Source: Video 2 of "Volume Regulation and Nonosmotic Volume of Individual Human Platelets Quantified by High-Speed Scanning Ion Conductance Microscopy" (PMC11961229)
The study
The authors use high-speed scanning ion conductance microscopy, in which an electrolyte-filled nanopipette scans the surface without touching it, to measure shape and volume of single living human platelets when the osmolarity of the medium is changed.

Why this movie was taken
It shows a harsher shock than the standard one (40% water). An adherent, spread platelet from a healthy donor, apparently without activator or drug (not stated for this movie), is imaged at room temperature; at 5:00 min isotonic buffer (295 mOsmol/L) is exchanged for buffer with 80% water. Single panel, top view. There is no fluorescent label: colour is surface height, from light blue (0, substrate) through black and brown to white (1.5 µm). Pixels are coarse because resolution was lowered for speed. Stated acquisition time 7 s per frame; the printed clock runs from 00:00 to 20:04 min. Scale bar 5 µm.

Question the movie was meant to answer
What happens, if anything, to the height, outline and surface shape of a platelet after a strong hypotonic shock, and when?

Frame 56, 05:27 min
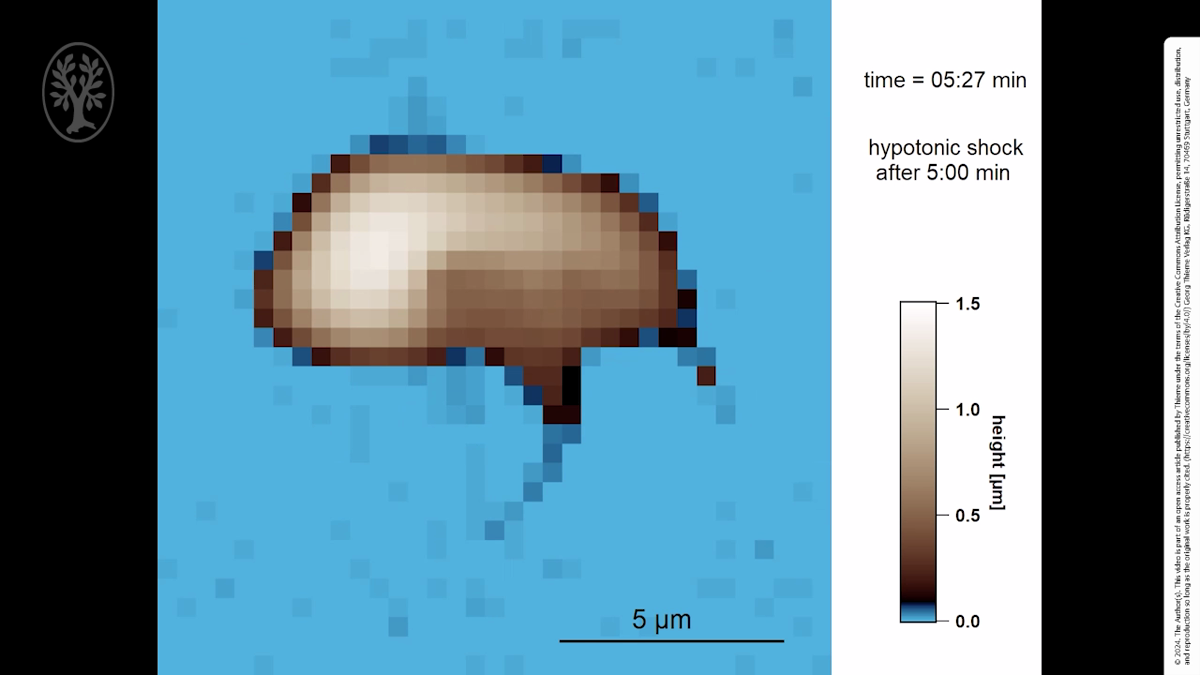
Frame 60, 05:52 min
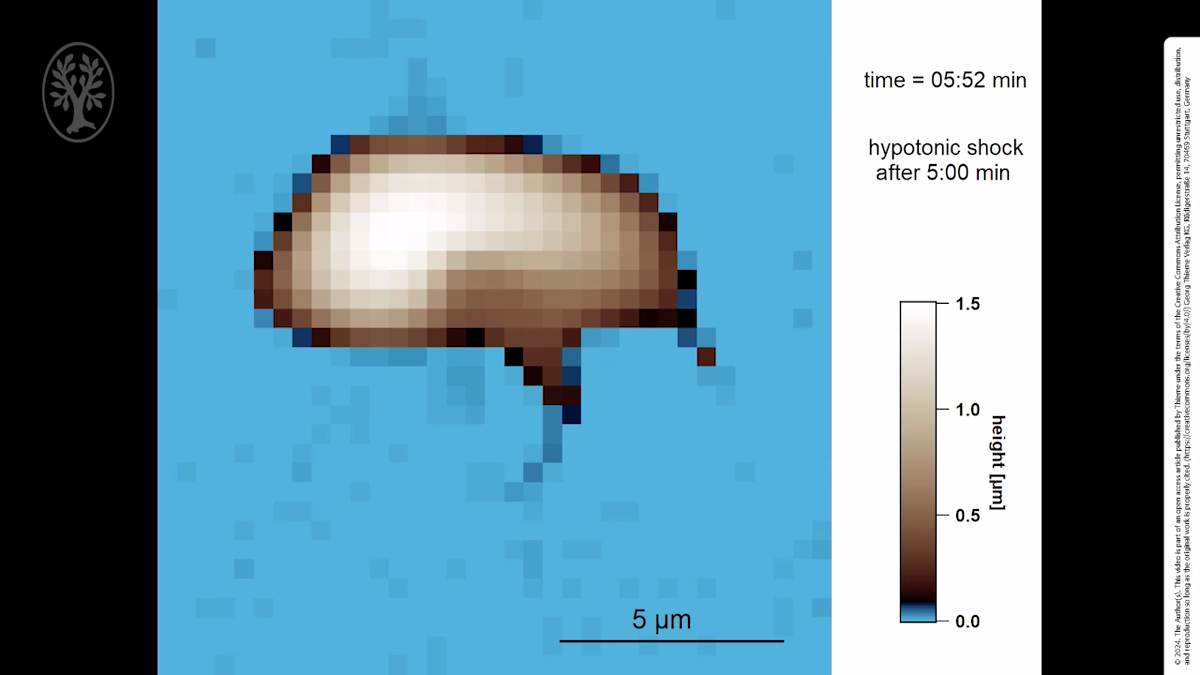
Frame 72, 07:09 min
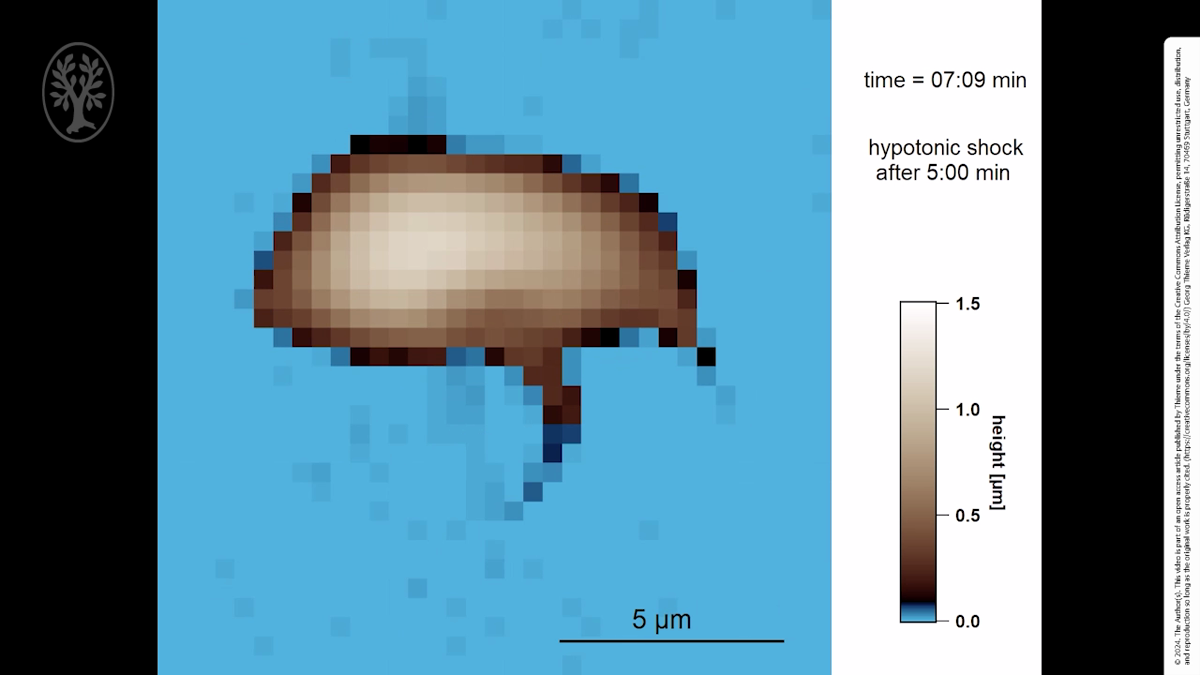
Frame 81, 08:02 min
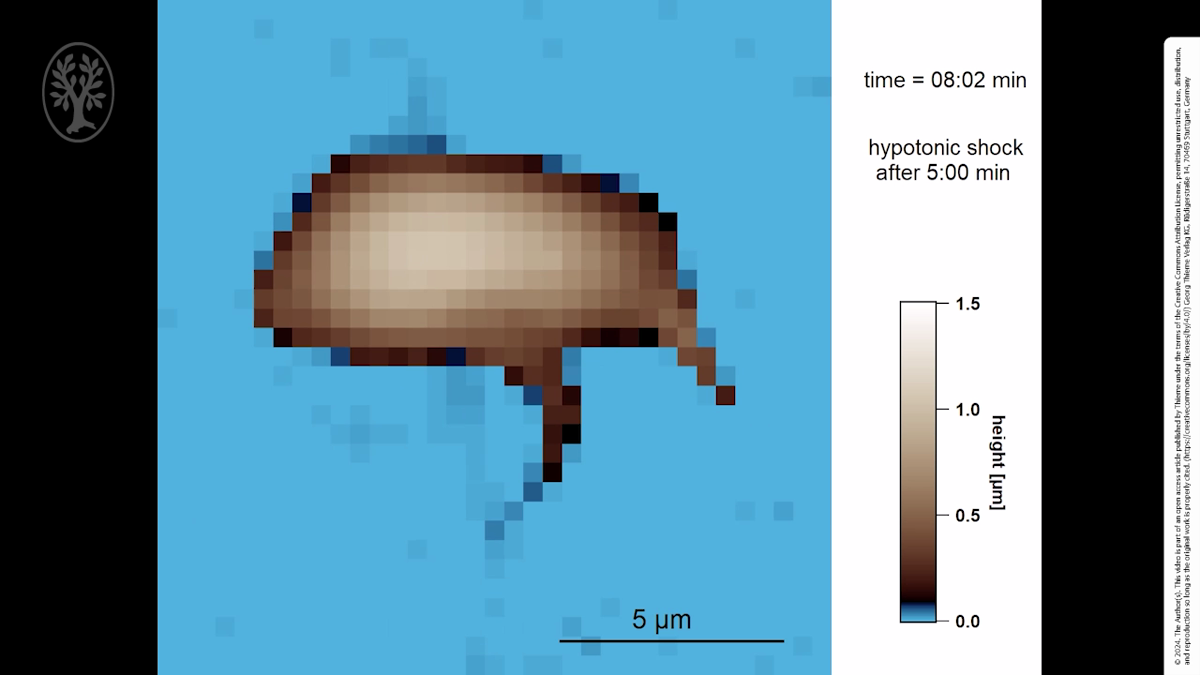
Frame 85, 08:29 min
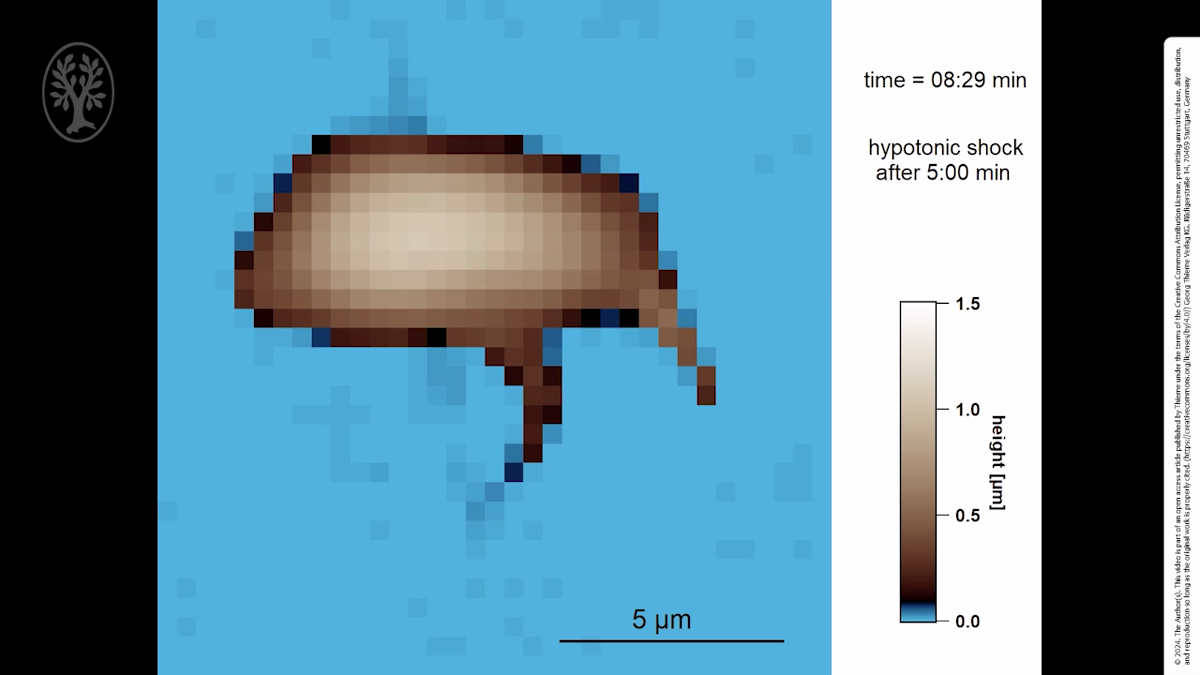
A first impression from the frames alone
The part of the platelet that was tallest at rest swells least and fills last. Frames: the baseline mound (about 0.4 µm) lies mainly on the filopodium side of the body. After the shock, the pocket that stays near 0.5 µm largely overlaps that side of the mound, and its last remnant (06:18-07:09) lies close to the mound's earlier peak. The formerly flat end becomes the 1.5 µm dome. The overlap is partial because the pocket extends further toward the corner filopodium. Knowledge: granules and organelles usually gather centrally in spread platelets, and solids contribute nonosmotic volume. Inference: the granule zone may be a crosslinked, low-water plug that resists swelling for 2-3 minutes while the organelle-poor lamella balloons. A low water fraction alone would not keep a step beside connected cytoplasm, so mechanical tethering is also needed. This would make nonosmotic volume a local property as well as a whole-cell one.

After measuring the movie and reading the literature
One swelling platelet keeps a low pocket briefly
After a strong water shock one platelet bulged into a dome on one side while a pocket on the other side stayed low for one to two minutes; the pocket partly covered the part that had been tallest at rest, but equally flat parts behaved differently on the two sides, and in two other platelets the tallest part rose almost as much as the rest.

The tests that would decide the organelle-plug idea (granule, actin or tubulin labels, drugs, many cells) cannot be run on these movies, and the check that could be run, repetition, came out against it: the mound lags as a pocket in 1 of 3 platelets.

In that platelet the event is real. Under 80% water it swells about threefold (9.6 to 29.3 fL). One end becomes a 1.3-1.5 µm dome while a pocket on the filopodium side stays near 0.5 µm. Against a pressurised membrane pinned to the same outline, the surface there is 0.56-0.64 µm too low from 05:27 to 06:18, 0.32 µm at 07:09, and by 11:13 the cap fits with R2 0.97. Maps take about 26 s, so the first are smeared by swelling, but the pocket outlasts that.

The pocket covers 0.74-0.89 of the tallest resting pixels, against about 0.26 by shifting. Yet resting height is not what sets swelling. Flat surface of the same height reaches 1.16 µm on one side and 0.53 on the other; the upper mound reaches 1.03, the lower mound 0.59 (groups chosen after seeing the pocket). By 11:13 the lower mound, at 0.94 µm, stands above the flat groups, which a permanently water-poor region would not predict.

In V3, same dose, the mound keeps level with the flat side (1.04 vs 1.06 µm at 05:41) and the main shortfall lies below it near a notch. In V1, at 40% water, mound and flat gain alike after registration.

Several measurements favour the first reader. In V2 height predicts the shortfall (rho -0.70 to -0.52) and adds to a position model (R2 0.74 to 0.91 at 05:27); V3 has a weak same-sign trend (0.53 vs 0.70 µm gained). In a single cell, height and position cannot be cleanly separated, and sideways pipette contact is not fully excluded.

The reading kept is narrow: in one platelet the surface of one part of the body was held down for one to three minutes and then let go. What held it, and whether filopodium roots matter, is untested. Cytochalasin D leaving whole-cell peak volume unchanged in the paper gives no support to an actin restraint.

The paper uses this video for filopodia and treats nonosmotic volume as a whole-cell value. Position-dependent osmotic swelling (PMC8649806) and minutes-long cytoplasmic pressure gradients (PMC13008352) are known in other cells. What remains is a single platelet example of a known kind.

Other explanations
1. Granule or organelle plug with locally high nonosmotic volume (first reader). FOR: overlap and the height correlations above; weak same-sign trend in V3. AGAINST: upper mound swells to 1.03 µm while the flat lower right stays at 0.53; fixed solid content should leave a lasting shortfall, yet by 11:13 the lower mound (0.94 µm) is above all four flat groups (0.56-0.84) and the height-residual correlation reverses to +0.48; not found in V3 or V1 as a pocket. Needed tests, not possible here: granule, actin or tubulin labels, drugs, more cells. About 0.2.

2. Geometry: a smooth cap over an off-centre mound gives a low ratio there. FOR: late V2 and V3 maps fit a cap (R2 0.93-0.97), and the partial correlation of height with gain stays near -0.8 to -0.9 even then, so that statistic is not evidence for a plug. AGAINST: cannot make a -0.6 µm pocket. Explains the ratio only.

3. Scan timing within a 26 s map. FOR: may shape 05:01 and part of 05:27. AGAINST: pocket remains at 05:52 and 06:18 with volume flat (29.0, 29.3 fL), and the same rows hold dome and pocket. About 0.05.

4. Probe artefact. FOR: retract distance is only 0.5 µm, and the largest x-steps are 0.44-0.46 µm, just under it; steps of 0.67-0.72 µm occur in y. AGAINST: those y-steps are at the upper cell edge, and a slew limit should not hold a broad plateau over several maps. Sideways contact by the pipette is not excluded. About 0.1.

5. Local volume-regulation loss: whole-cell loss starts only after 06:18, after the pocket appears. About 0.05.

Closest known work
Nearest, passages opened: PMC8649806. Same: osmotic swelling curves differ by position on one cell, modelled as poroelastic; structural differences inside the cell are discussed. Different: not platelets; no minutes-long pocket in the passages read. Left as new: one platelet with a transient sub-cap pocket after 80% water.
PMC13008352 (passages opened): cytoplasmic pressure gradients can last minutes; possible mechanism, other cells, no hypotonic topography.
PMC5500533 (passages opened): SICM of spread platelets, granules possibly central; no osmotic shock.
PMC6012506 (passages opened): hypotonic platelet swelling by diameter and light transmission; no surface map.
PMC11961229 (source, opened): whole-cell analysis.

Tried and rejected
Swelling ratio against resting height: rejected as evidence, since dividing by resting height biases it negative even for uniform gain.
Edge-corrected partial correlation of height with gain (-0.7 to -0.9): rejected, because it stays as strong after the pocket has gone.
Unregistered V1 gave rho -0.32; after registration -0.06, -0.10, then +0.11, +0.04, +0.14 at 05:10-05:39. V1's least-filled pixel is a low spot only in the first map or two, then moves around.
Translation null: weak, positions overlap. Scan timing, hop limit and clipping: checked, not sufficient for the pocket.
Not run: distance of the shortfall from filopodium roots; held-out spatial validation of the height term (call budget).
Searches found no report of a local swelling pocket in platelets; most hits were screened by title and opening only.

